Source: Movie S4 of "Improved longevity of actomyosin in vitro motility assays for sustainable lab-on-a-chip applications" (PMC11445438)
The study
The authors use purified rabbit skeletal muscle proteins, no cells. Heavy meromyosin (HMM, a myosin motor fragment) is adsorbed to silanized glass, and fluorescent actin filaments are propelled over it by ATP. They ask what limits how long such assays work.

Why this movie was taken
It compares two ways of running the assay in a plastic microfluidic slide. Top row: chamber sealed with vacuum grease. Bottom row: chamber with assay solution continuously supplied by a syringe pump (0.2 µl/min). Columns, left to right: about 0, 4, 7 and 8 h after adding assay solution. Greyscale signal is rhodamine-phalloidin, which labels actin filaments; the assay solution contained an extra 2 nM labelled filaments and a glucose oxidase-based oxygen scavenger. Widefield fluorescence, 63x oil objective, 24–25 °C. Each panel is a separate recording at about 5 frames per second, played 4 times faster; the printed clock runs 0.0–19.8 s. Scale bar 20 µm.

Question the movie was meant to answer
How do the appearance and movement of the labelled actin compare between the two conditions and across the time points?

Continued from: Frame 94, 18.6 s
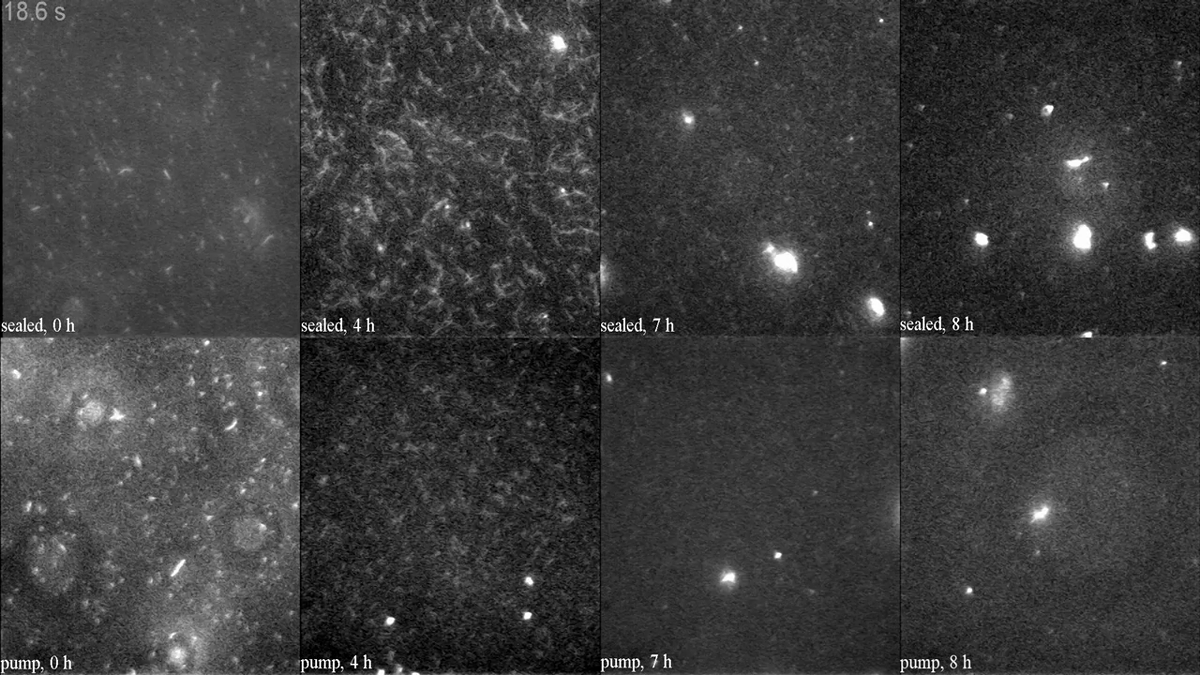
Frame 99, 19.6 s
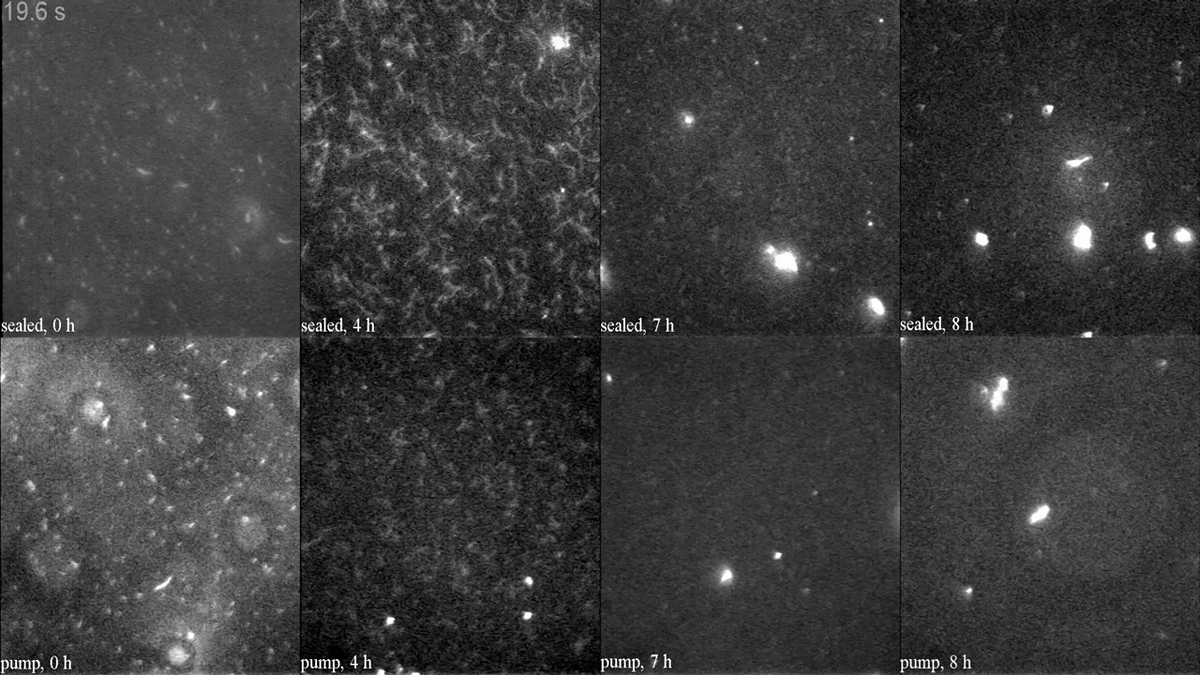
HMM motors are still gliding actin in both fresh chambers near the end of the recordings. The filament near the sealed 0 h chamber's right edge travels on by about a body length while its axis turns through flat. The steep pumped rod glides about its own length and ends slightly bent, so motors still drive it fully after its hairpin turn. A curved filament higher up straightens, then shortens to a compact spot by about 19.4 s, probably folding or turning tightly.

In the sealed 4 h mat, the fan-like tuft breaks up by about 19.0 s, another passing alignment. One right-hand point stays fixed, favouring a small stuck aggregate; a left-hand one vanishes almost at once. Pumped 4 h strands remain faint and mobile.

From about 19.2 s, two pumped 8 h clumps sharpen while smaller points dim, suggesting a focus change across clumps at different heights; some earlier "flexing" there may have been this. The larger pumped 7 h clump moves on past the far side of its second loop, while its neighbour has not moved. The other late clumps hold. At 8 h no gliding filaments are resolved, so motor failure and filament loss remain indistinguishable there.

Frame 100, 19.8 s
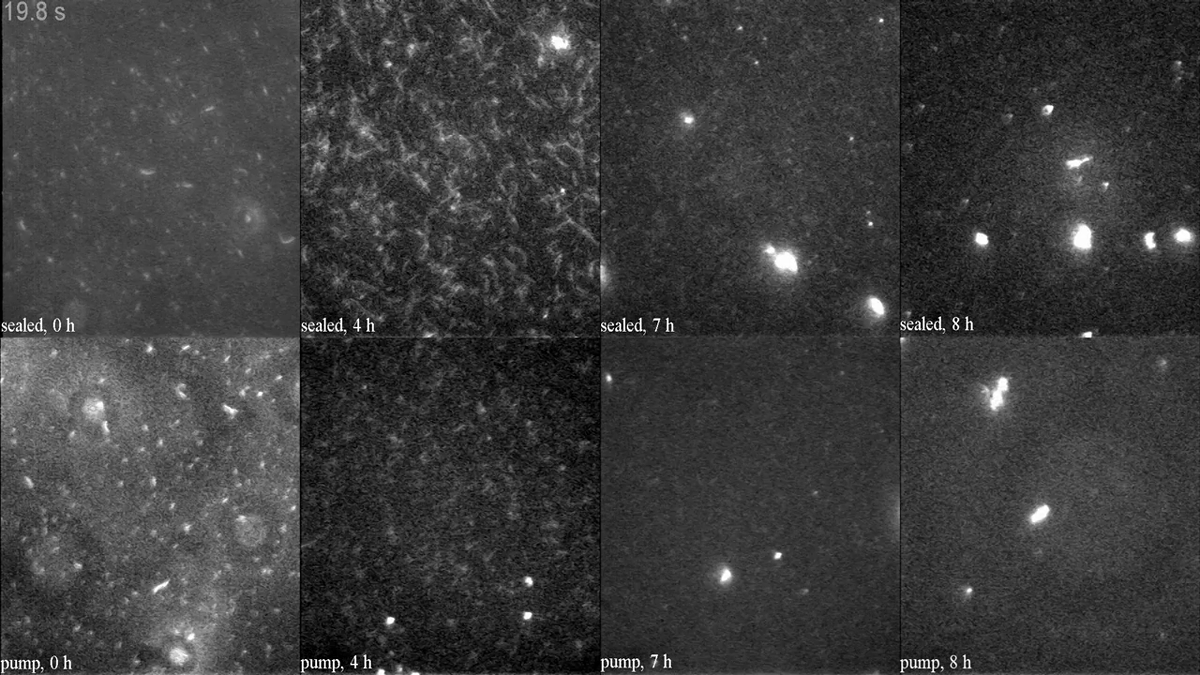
HMM motors are still acting on actin in the fresh chambers in this last 0.2 s. The filament near the sealed 0 h chamber's right edge bends into a shallow U as it edges forward, another turn in progress. In the pumped chamber, a compact spot on the upper right, probably the filament that had just shortened, opens again into a short bent rod, so it had folded or turned tightly rather than been lost.

In the sealed 4 h mat, a straight, forked strand sharpens below the fixed right-hand point, which again does not move. Pumped 4 h strands shift faintly. The late clumps look the same apart from a small further move of the circling pumped 7 h clump.

Overall, HMM glides actin at 0 and 4 h in both chambers, and at 7 h still moves faint, short filaments at about two-thirds or less of the 4 h speed in both. By 8 h only fixed clumps can be resolved. Supplying fresh solution therefore shows no clear benefit here, which suggests ATP depletion or acidification of the bulk solution is not the only limit. Actin aggregation or loss of working HMM could contribute, but these recordings cannot separate them.

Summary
HMM heads on the glass bind actin, split ATP and make power strokes that push filaments along. At 0 h this machinery works in both chambers from 0.0 to 19.8 s. Short, separate filaments glide at about 6–8 µm/s; the longest, about 5–8 µm, move roughly a body length per second. They turn through curves, and one pumped filament makes three hairpin turns (about 9.6, 15.1 and 18.1 s), closing to a spot and leaving on a reversed course with its label intact.

At 4 h the sealed chamber holds a dense mat of longer, wavy filaments. It rearranges within about a second, yet spreads as gliding does, at about 7 µm/s; star-like junctions and thick strands form and disperse throughout, so most are temporary overlaps. Pumped 4 h filaments are fainter but glide at about 6 µm/s.

By 7 h compact clumps, probably actin aggregates, hold most label, but faint short filaments between them still glide at about 4 µm/s in both chambers. At 8 h no gliding filaments can be resolved. Most clumps stay anchored; one pumped 7 h clump starts circling at about 6 s.

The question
The movie answers this partly. Both chambers follow the same course: fast gliding at 0 and 4 h, slower gliding of faint short filaments beside clumps at 7 h, and only clumps at 8 h. Frames at 0.0, 5.2, 10.2, 15.4 and 19.8 s show this: filament patterns change at 0 and 4 h, with faint specks shifting at 7 h, while clumps dominate the 8 h fields. Motor activity thus outlasts the loss of obvious filaments at 7 h; at 8 h motor failure, filament loss and faintness cannot be separated. The clearest difference is the denser, longer, sharper actin in the sealed 4 h chamber. Continuous supply shows no visible benefit, and the slowing by 7 h is similar with or without it, so exhausted or acidified bulk solution is probably not the sole limit. Drag from a growing share of dead heads is one possibility: such heads are known to act as obstacles to sliding in this assay [PMC6494787]. Single fields, separate recordings, possible display scaling and a nominal frame rate prevent ranking the chambers finely or naming the cause.

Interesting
1. Defocused round bodies in the pumped 0 h chamber drift slowly in a shared direction, about 0.5–0.8 µm/s, while filaments glide independently and some ten times faster. Solution flow may be carrying aggregates or debris above the surface, hinting that clump precursors exist early; similar bodies in the sealed chamber show no clear shared drift. Confidence is moderate for the drift, low for their identity. Test: image at several depths, with the pump on and off, and without labelled actin.

2. Sealed 4 h filaments are longer and more crowded than at 0 h. Recruitment from solution, end-to-end annealing or weaker fragmentation could explain this. Confidence is moderate for the difference, low for the cause. Test: omit the extra filaments, or add a second colour and look for mixed filaments.

3. The larger pumped 7 h clump is still until about 6 s, then circles counterclockwise about one and a half times on a loop roughly 3.5 µm across, at about 1.2 µm/s, rotating in the same sense, while its neighbour stays fixed. In simulations, filaments pinned at one end over motors can rotate continuously in one direction [PMC12056559], so active heads may be driving this clump about a tether. Steady flow or Brownian motion fits one-way circling less well. Confidence is high for the circling, moderate for motors as the driver. Test: stop the flow, then remove ATP and see which one halts it.

